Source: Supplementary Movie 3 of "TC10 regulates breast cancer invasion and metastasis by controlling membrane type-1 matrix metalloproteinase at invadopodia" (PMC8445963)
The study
The authors ask whether TC10, a Rho-family GTPase related to Cdc42, has a role at invadopodia, the actin-rich protrusions with which tumour cells degrade extracellular matrix. MT1-MMP is a transmembrane protease involved in that degradation.

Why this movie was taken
It is part of the basic description of TC10 in live MTLn3 cells (rat mammary adenocarcinoma); no drug or knockdown is stated. Three panels show the same field: left, mtagBFP2-cortactin in greyscale, whose bright spot marks the invadopodium; middle, wild-type mNeonGreen-TC10; right, MT1-MMP-mCherry. The middle and right panels are in pseudocolour, apparently from black/purple (low) to red/white (high); they show fluorescence intensity, so protein location, not TC10 activity. TIRF microscopy with a deep setting (about 360 nm from the coverslip), 60x, one frame every 10 s for 1 h (printed clock, h:min:s). Scale bar 2 µm.

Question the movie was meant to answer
Where are TC10 and MT1-MMP relative to the cortactin spot and to each other, and how does this change over time, if at all?

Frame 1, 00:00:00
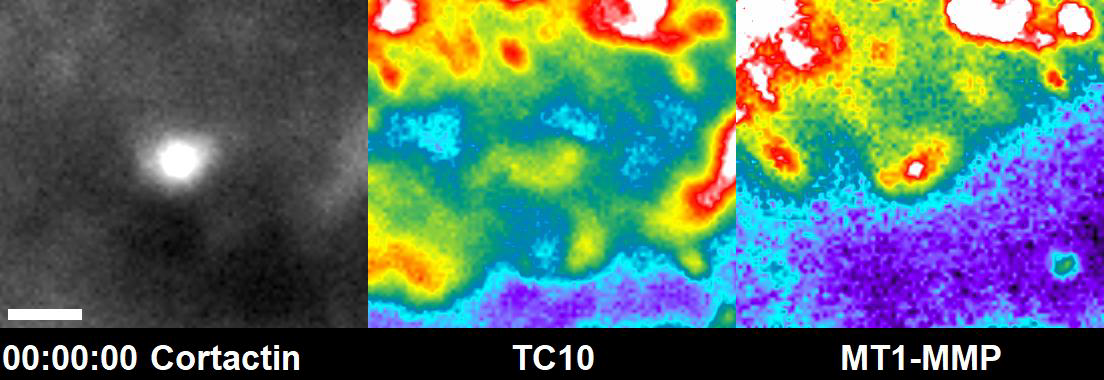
An MTLn3 carcinoma cell is pressing an invadopodium against its substrate. In such structures, cortactin stabilises branched Arp2/3-nucleated actin, while MT1-MMP delivered by exocytosis, and removed again by endocytosis, cleaves matrix at the surface. TC10 belongs to the Cdc42 family and is known in other cells to support vesicle tethering and fusion through effectors such as exocyst subunit Exo70, so it could plausibly influence protease delivery. The movie asks whether TC10 and MT1-MMP share the cortactin site, and whether that arrangement changes over an hour.

The invadopodium is already assembled: cortactin forms one compact focus roughly 1–1.5 µm across. MT1-MMP is concentrated at the same site, standing out from its surroundings, whereas TC10 forms only a modest, broader patch there. TC10 is far stronger in a band at one side that also carries faint cortactin, probably a ruffle or folded membrane edge, and it spreads into a peripheral zone where MT1-MMP is sparse. Away from the invadopodium, both proteins fill large bright bodies, several of which overlap, probably endosomal compartments. Because this deep TIRF field reaches about 360 nm, overlap cannot separate surface protein from vesicles just beneath it, and intensity does not reveal whether TC10 is GTP-bound.

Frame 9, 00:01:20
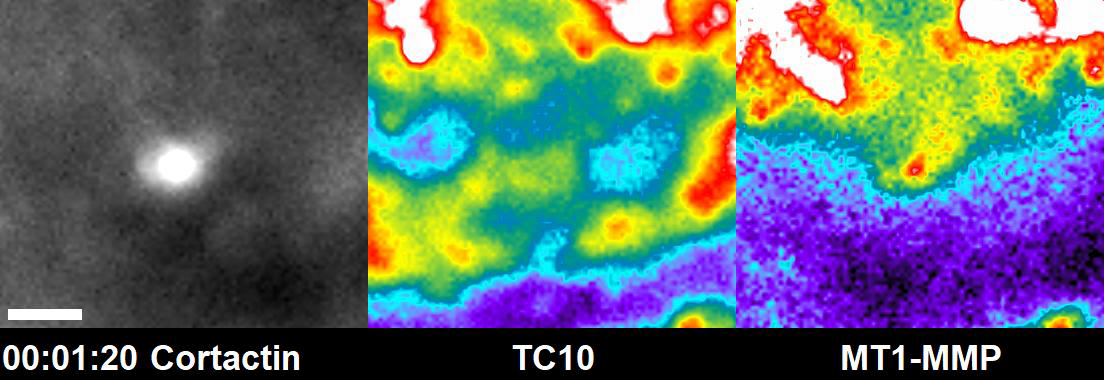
The invadopodium keeps its actin core while membrane traffic around it shifts every few tens of seconds. Cortactin stays compact and in place, but MT1-MMP at the site broadens and brightens at about 40–50 s, as signal from the large MT1-MMP-rich compartment extends toward it, then shrinks by 1:20 to a smaller focus. This could be a carrier approaching and retreating, or protease being delivered and then endocytosed; without a surface-only signal the two can't be told apart. TC10 shows no matching peak there, and its modest patch is slightly weaker by 1:20.

Elsewhere, some carriers hold both proteins: a small spot between the invadopodium and the large bodies carries TC10 and MT1-MMP at 50 s, and a shared body enters near the periphery. A peripheral TC10 spot brightens without MT1-MMP, so the pools overlap only partly. An isolated MT1-MMP spot vanishes between 30 and 40 s, by fusing or by leaving the TIRF field. The cortactin-positive side band fades, consistent with a transient ruffle.

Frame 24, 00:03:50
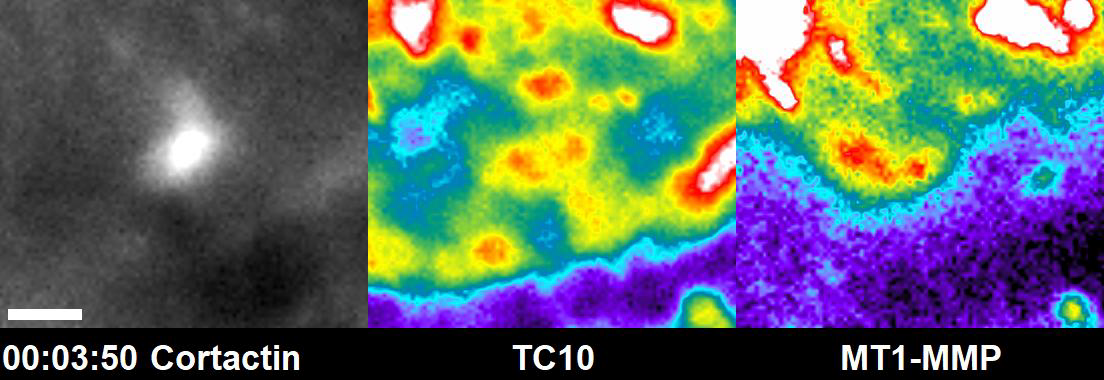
The cell appears to route MT1-MMP membrane from the large compartment to the invadopodium, then lose that connection. A continuous streak links compartment and focus by 1:40–1:50, and MT1-MMP at the core peaks at 1:50 and again at about 2:50 before the streak thins by 3:00. By 3:30 most of this membrane lies nearly 2 µm to one side, with the focus almost lost; by 3:50 it is a two-lobed patch with a dim focus. In other cells, MT1-MMP reaches podosomes and invadopodia through tubules from late endosomes [PMC10858897], where WASH, actin, cortactin and exocyst gather at the contact with plasma membrane [PMC10049710]. This streak may be such a tubule or a row of carriers, but fusion itself isn't resolved.

Cortactin remodels too: a tail is clear by 2:40 on the compartment side, after the streak had formed, perhaps from actin assembling on membrane or the core extending.

TC10 rises slowly from about 2:10 into patches overlapping and flanking the core, persisting as MT1-MMP falls, so it is less absent here than the first minute suggested. The TC10-rich side band strengthens again. Near it, an MT1-MMP carrier dims while moving about 2 µm outward.

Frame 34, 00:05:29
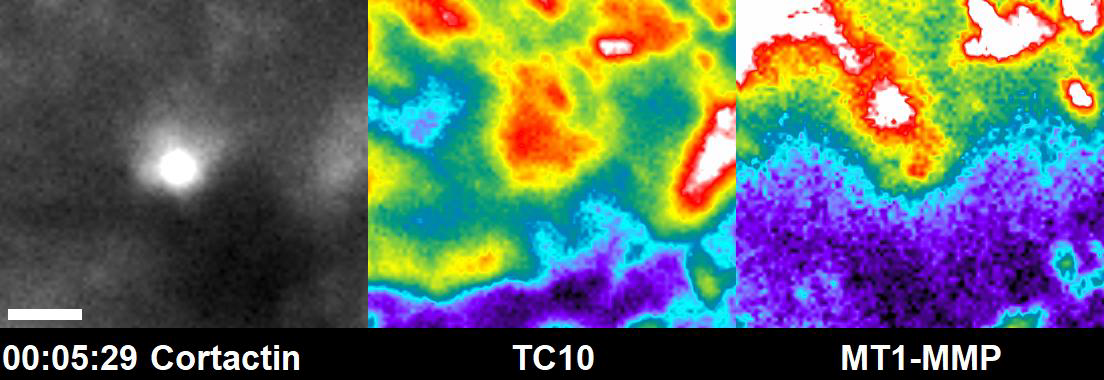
The cell renews the membrane route from the MT1-MMP compartment to the invadopodium, so the loss of connection noted earlier was temporary and supply looks episodic. MT1-MMP narrows to a focus at the cortactin core by 4:09, rejoins the compartment through a streak by 4:20, peaks around 4:39 and falls by 5:00–5:10. By 5:29 a much brighter MT1-MMP body sits nearly 2 µm behind the core, linked to the compartment, while the focus at the core stays modest. This is probably an incoming carrier or endosomal extension, though membrane sinking into the TIRF field would look similar.

TC10 behaves differently: its patches merge around the core by 4:39, persist through the MT1-MMP dip, and are strongest at 5:29, spreading toward the new body. This suits a longer-lived TC10 membrane domain visited by MT1-MMP carriers, but doesn't show that TC10 drives delivery.

The cortactin tail persists through the MT1-MMP dip, then shortens as the body appears, so it doesn't simply track cargo. Cortactin returns to the TC10-rich side band, supporting renewed ruffling.

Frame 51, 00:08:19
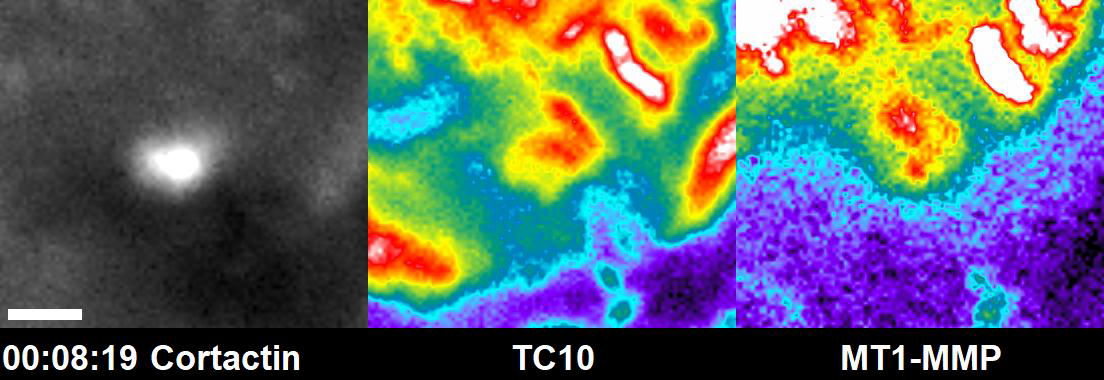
The cell holds a reservoir of MT1-MMP membrane beside the invadopodium for over two minutes, then loses most of its signal within 30 s. The MT1-MMP body noted at 5:29 creeps from nearly 2 µm to about 1.3 µm behind the core and enlarges by 7:49, as the focus at the core brightens. By 8:19 both have dimmed, leaving two modest foci. Protease transfer followed by dispersal or endocytosis would fit, but so would the body rising out of the TIRF field.

TC10 overlaps the MT1-MMP body, clearly so at 6:29, and at 7:49 its patch extends back toward the compartment. By 8:19 it too is smaller and weaker, strongest to one side of the core, so the TC10 domain is less independent of MT1-MMP than I suggested. Their ties still vary by site: moving peripheral carriers and an elongated endosome-like body hold both, while a strengthening peripheral TC10 patch lacks MT1-MMP.

Cortactin broadens slightly but stays in place, so the actin core outlasts these membrane changes.

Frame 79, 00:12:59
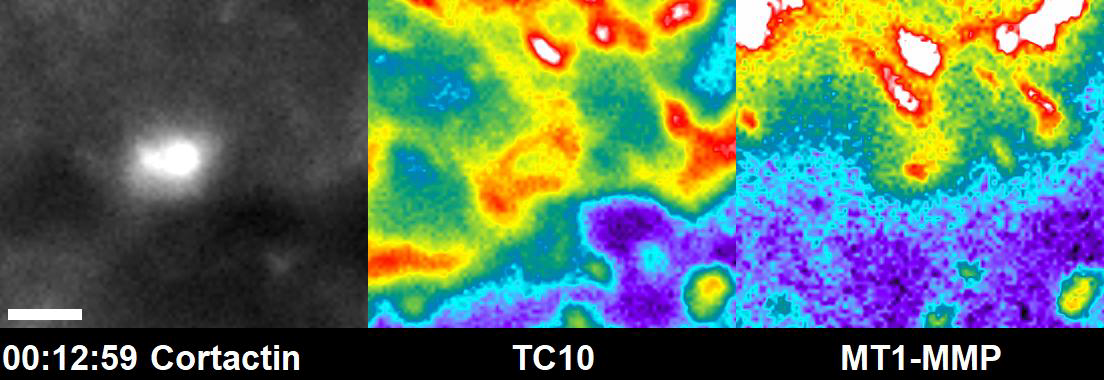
The cell has the MT1-MMP reservoir back behind the invadopodium almost at once: the loss at 8:19 lasted only 10–20 s. By 8:30 a large body again lies 1.3 µm from the core, and by 8:40 it is continuous with the focus, where MT1-MMP is brighter than at any time since 4:50. So quick a return suits an endosome moving in and out of the TIRF field better than protease being used up and replaced. The body then stands nearly 2 µm back at 9:10 and 9:50 and is mostly gone by 10:40. A narrower streak reaches from the compartment by 11:10, the focus flares briefly near 12:20, and the streak withdraws by 12:59, leaving a bright body with a short tail. A small focus stays at the core throughout. Actin binding could retain it, but in SCC61 carcinoma cells MT1-MMP at invadopodia exchanges with time constants of 26 and 259 s, mainly by vesicle transport [PMC3325185].

TC10 peaks beside the core near 9:50, then stretches toward the compartment. It also grows a second arm on the opposite side, where a cortactin tail has formed by 10:40 but MT1-MMP is not enriched. By 12:59 TC10 forms a curved band around the core, so part of its pool probably follows actin-rich membrane. At the periphery, an arriving carrier holds both proteins. The TC10-rich side band breaks up as its cortactin fades, suggesting the ruffle collapsed.

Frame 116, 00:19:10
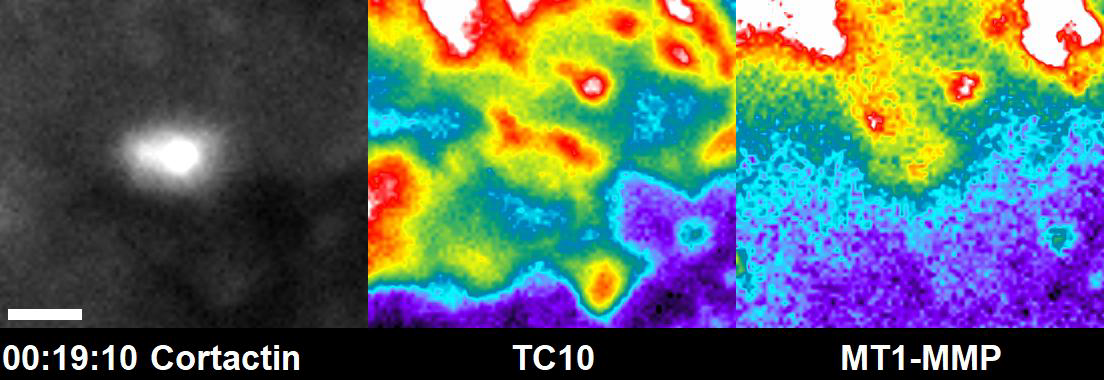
The cell brings MT1-MMP membrane up to the invadopodium again, and TC10 and MT1-MMP rise there largely together. A small MT1-MMP body sits 1.4 µm from the core at 14:00 but slides away sideways by 14:30, with the main body 2.7–2.8 µm behind. TC10 strengthens over the core in that same minute, while MT1-MMP around it is falling, then eases. Both climb from about 15:30: by 15:59 MT1-MMP fills a patch reaching the core, and TC10 is highest just afterwards. The main MT1-MMP body then comes to about 1.2 µm from the core and stays from 17:00 to 18:30 before shrinking to a small spot by 18:50. TC10 stays high until about 18:30, then falls to two lobes by 19:10: one on the remaining MT1-MMP spot, one beside the core. The early TC10 rise could mean that it arrives first to receive carriers, but TC10 was already present and a carrier lay close by, so this episode doesn't show a clear order or cause.

Elsewhere the pools separate again. Two peripheral TC10 domains grow without matching MT1-MMP, probably at plasma membrane, while a few small carriers hold both. Cortactin changes shape slightly but stays put, so the actin core outlasts this visit too.

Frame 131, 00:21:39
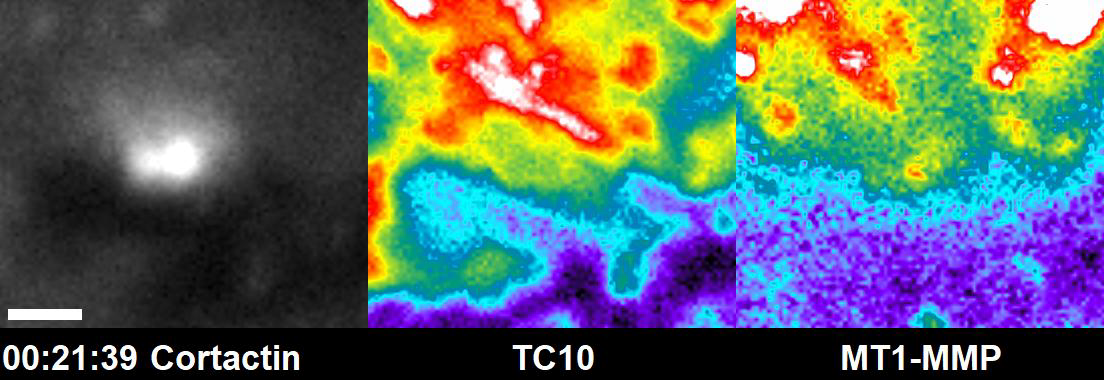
The cell is gathering TC10-rich membrane behind the invadopodium without a matching delivery of MT1-MMP. TC10's two lobes join into a band by 19:40, link back toward the endosomal compartment by 19:59 and intensify from 20:49, ending as a bright bar about 1 µm behind the core. Over the same period, the trailing MT1-MMP body draws back toward the compartment, overlapping only the far part of the bar, while a small MT1-MMP focus stays at the core. TC10 accumulation therefore doesn't reliably bring protease in, at least on this timescale, weakening the idea that it arrives first to receive carriers.

A diffuse cortactin cloud spreads behind the unmoved core from 20:49, overlapping the TC10 band. Together they suggest an actin-rich ruffle or membrane fold, though TC10 vesicles could contribute. Meanwhile the peripheral TC10 domains fade and their outline pulls inward, probably because the thin cell margin is retracting or lifting. One carrier keeps both proteins for over a minute, so some shared traffic continues.

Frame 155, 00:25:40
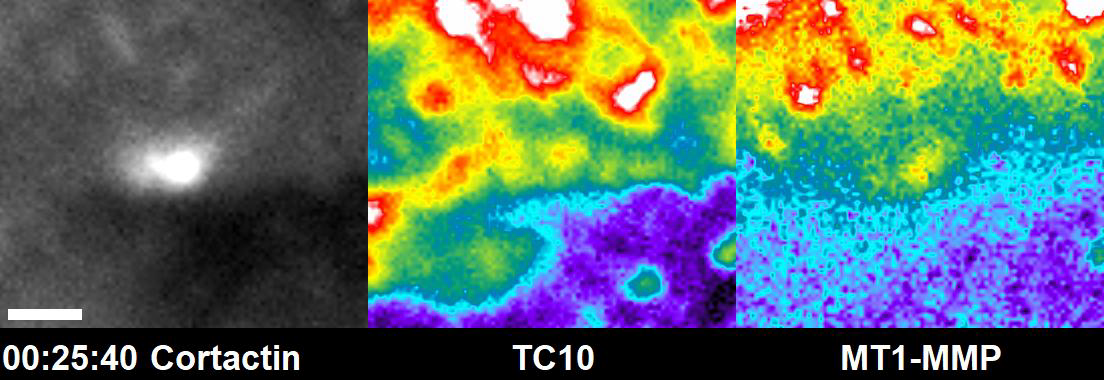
The cell reshapes the actin-rich membrane behind the invadopodium, then withdraws it without a large MT1-MMP delivery. TC10's bar shortens by 22:20 and gives way to two arms flanking a weaker zone. The diffuse cortactin cloud sharpens into two arms on roughly the same paths, clear from about 24:20 to 25:00, so shared folds or ruffles probably explain much of the pattern. TC10 vesicles contribute too: at 24:40 one arm breaks into rounded, TC10-rich bodies. Between 25:00 and 25:40 both sets of arms recede, leaving the cortactin core in place, a modest TC10 patch beside it and a TC10-rich body about 3 µm away with little matching MT1-MMP.

MT1-MMP keeps a small focus at the core, stretching briefly along one arm at 25:00–25:20 before shortening. This fits a retained pool, though continual exchange would look the same.

Elsewhere, a body on the compartment side holds both proteins from 24:20. At the periphery, a TC10 extension breaks up, leaving a spot without clear MT1-MMP, while a neighbouring TC10 domain regrows, so the earlier withdrawal was partly reversible.

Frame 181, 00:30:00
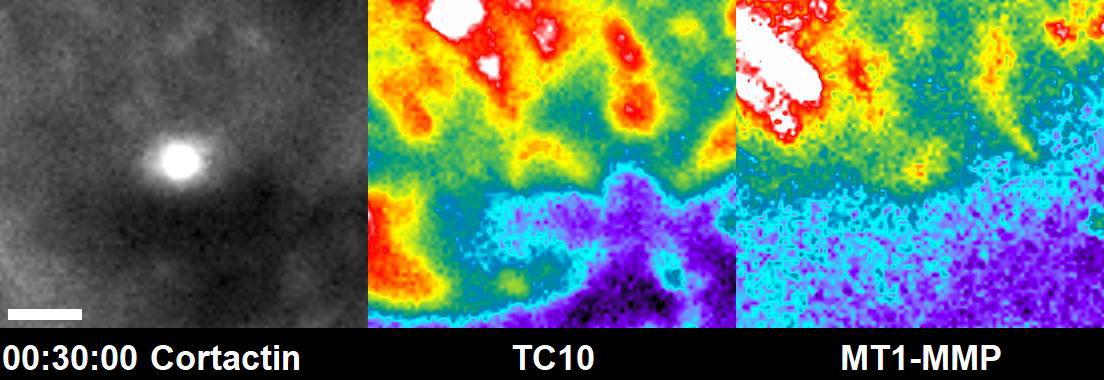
The cell keeps the invadopodium's actin core while simplifying the membrane around it, and stores MT1-MMP at a distance rather than making a clear delivery. Cortactin loses its side extension and remaining arm, leaving a compact, rounded focus by 30:00, probably as the peripheral branched actin disassembles. TC10's link to the strengthening side domain is strong at 27:10 but breaks by 28:29; its remaining patch becomes an arch along the compartment side of the core. A small MT1-MMP focus stays at the core itself, so the two proteins are adjacent but differently distributed.

About 3 µm away, an MT1-MMP compartment enlarges and brightens without a matching TC10 rise or a streak to the core. This probably reflects endosomal clustering or movement into the TIRF field. A separate MT1-MMP streak at 30:00 partly overlaps a TC10-rich body but points toward the cell margin. A peripheral body carrying both proteins disappears between 28:29 and 29:20, by fusion or departure, while the strengthening side domain still lacks matching MT1-MMP.

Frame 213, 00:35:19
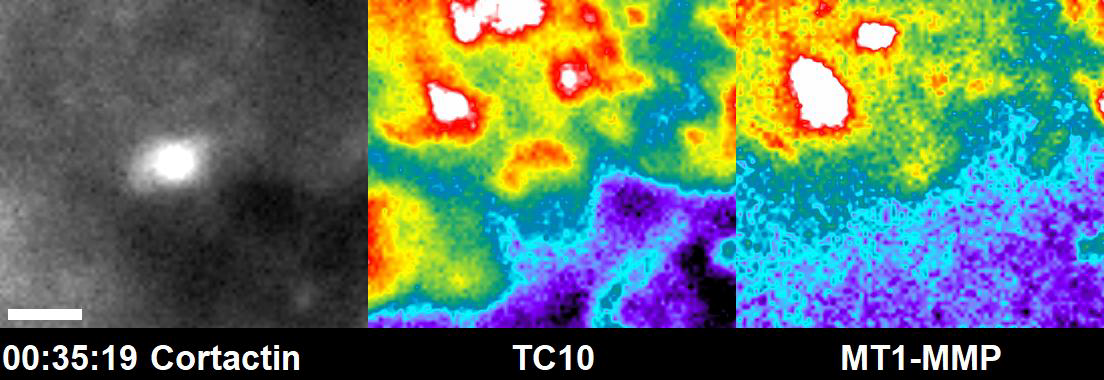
The cell brings a carrier holding both proteins right up to the invadopodium, where it vanishes. At 31:50 this TC10-rich body, with modest MT1-MMP, lies 2.2 µm from the core beside the main MT1-MMP compartment. It reaches 1.8 µm by 32:40, 1.4 µm by 33:00 and about 1 µm by 33:10, narrowing as its tip meets the TC10 arch at the core's edge; by 33:20 it is gone. Docking and fusion would fit so sudden a loss, and TC10-bearing vesicles fuse with plasma membrane in HeLa and neuronal cells [PMC3817099], but departure from the TIRF field would look alike. MT1-MMP at the core does not brighten afterwards, only stretching slightly until 33:30, so no sizeable gain is visible; it remains a small focus, as expected for a retained or slowly exchanging pool.

TC10 thickens from an arch into a patch that overlaps more of the core by the end, correcting the purely side-by-side arrangement at 30:00. Its lobe follows a short cortactin shoulder that appears by 31:50, supporting shared actin-rich membrane.

The MT1-MMP reservoir becomes compact, overlapping a TC10 body by 35:19. The peripheral TC10 side domain weakens and a dim TC10 strand forms beyond the main margin, probably reflecting thin membrane rearranging, again without matching MT1-MMP.

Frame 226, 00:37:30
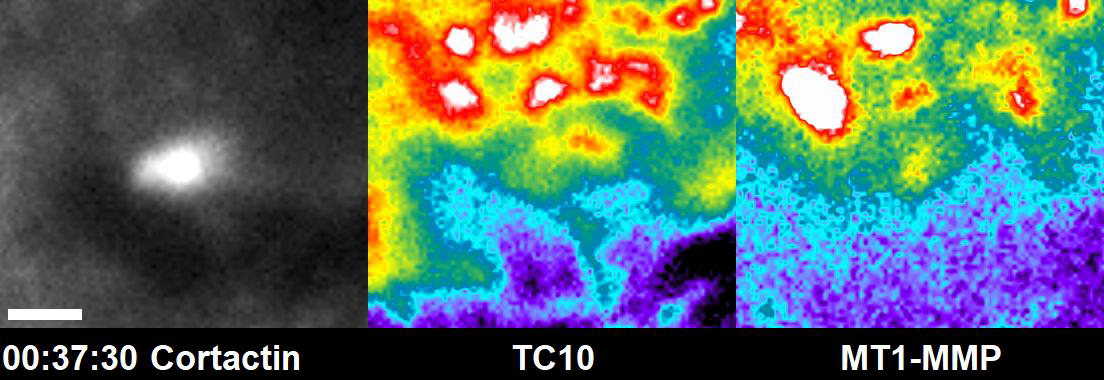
The cell shifts the TC10 membrane from the invadopodium's core to its flank, while MT1-MMP there barely changes. The TC10 patch over the core fades by 37:10, then returns by 37:30 over 1 µm to one side. There it overlaps a diffuse cortactin extension, with the core still in place. This again favours TC10 following remodelled, actin-rich membrane; the small MT1-MMP focus stays at the core, so the two are again offset.

Deeper in the cell, a TC10 body grows into a ring-like cluster around 36:20 with little matching MT1-MMP, then divides into smaller bodies, probably as endosomes cluster and separate. By 37:30 two of these carry MT1-MMP, one about 2 µm from the core, but neither connects to it. The reservoir's TC10 dims and returns while MT1-MMP stays high, so TC10 content varies even on a protease-rich compartment.

At the periphery, TC10 bridges the margin and outer membrane by 37:30 without MT1-MMP enrichment, probably as thin membrane re-spreads.

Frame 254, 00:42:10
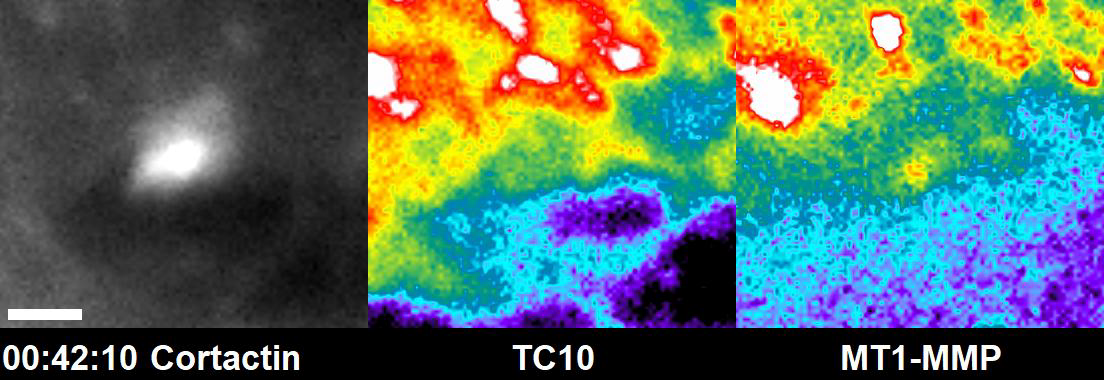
The cell regrows an actin-rich extension behind the invadopodium without making a clear protease delivery. Cortactin spreads from the fixed core into a short fan by 38:59, then gathers into a single arm reaching almost 2 µm toward the endosomes by 41:20, probably through branched actin assembly. TC10 loses its flank patch as the fan forms and regains only a modest one near the arm's side by 41:20–42:10, so it follows actin remodelling less closely than I suggested. The small MT1-MMP focus stays at the core.

The MT1-MMP reservoir, about 3 µm from the core until 41:10, shifts sideways to nearly 4 µm by 41:30 and 4.2 µm by 42:10, with TC10 bodies overlapping it only partly. A carrier holding both proteins persists about 4 µm from the core until 40:40, then disappears by fusion or departure.

At the periphery, the TC10 bridge breaks, and a curved band later encloses a TC10-poor pocket. MT1-MMP also rises faintly there by 42:10, so thin membrane approaching the substrate is likelier than selective TC10 recruitment.

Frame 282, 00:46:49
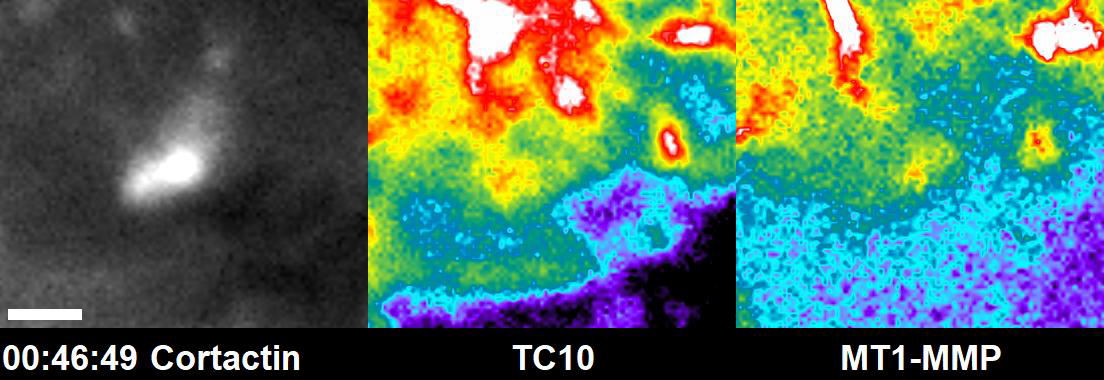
The cell carries its main MT1-MMP reservoir away from the invadopodium while extending the actin arm, still without a clear protease delivery. The reservoir keeps its brightness but drifts sideways, from about 4.3 µm to 4.7 µm away, and slides out of the imaged region between 44:10 and 45:30. Its disappearance therefore marks movement deeper along the cell, not dispersal or use. A second MT1-MMP body comes within about 2.5 µm of the core by 43:39, then alternates between compact and streaked shapes. TC10 lies beside it at first but overlaps it by 46:00, so the two probably share a remodelling endosome.

Cortactin thins into a longer arm with a faint spot beyond its end from 45:20, and the core gains a short lobe on the opposite side. A TC10 tongue extends from the endosomal side at 46:00, and by 46:49 a TC10 patch overlaps this lobe. MT1-MMP keeps its small focus at the core.

A carrier holding both proteins moves about 1 µm inward from 46:00, stopping short of the core. The TC10 pocket opens and partly recloses, supporting a restless thin margin.

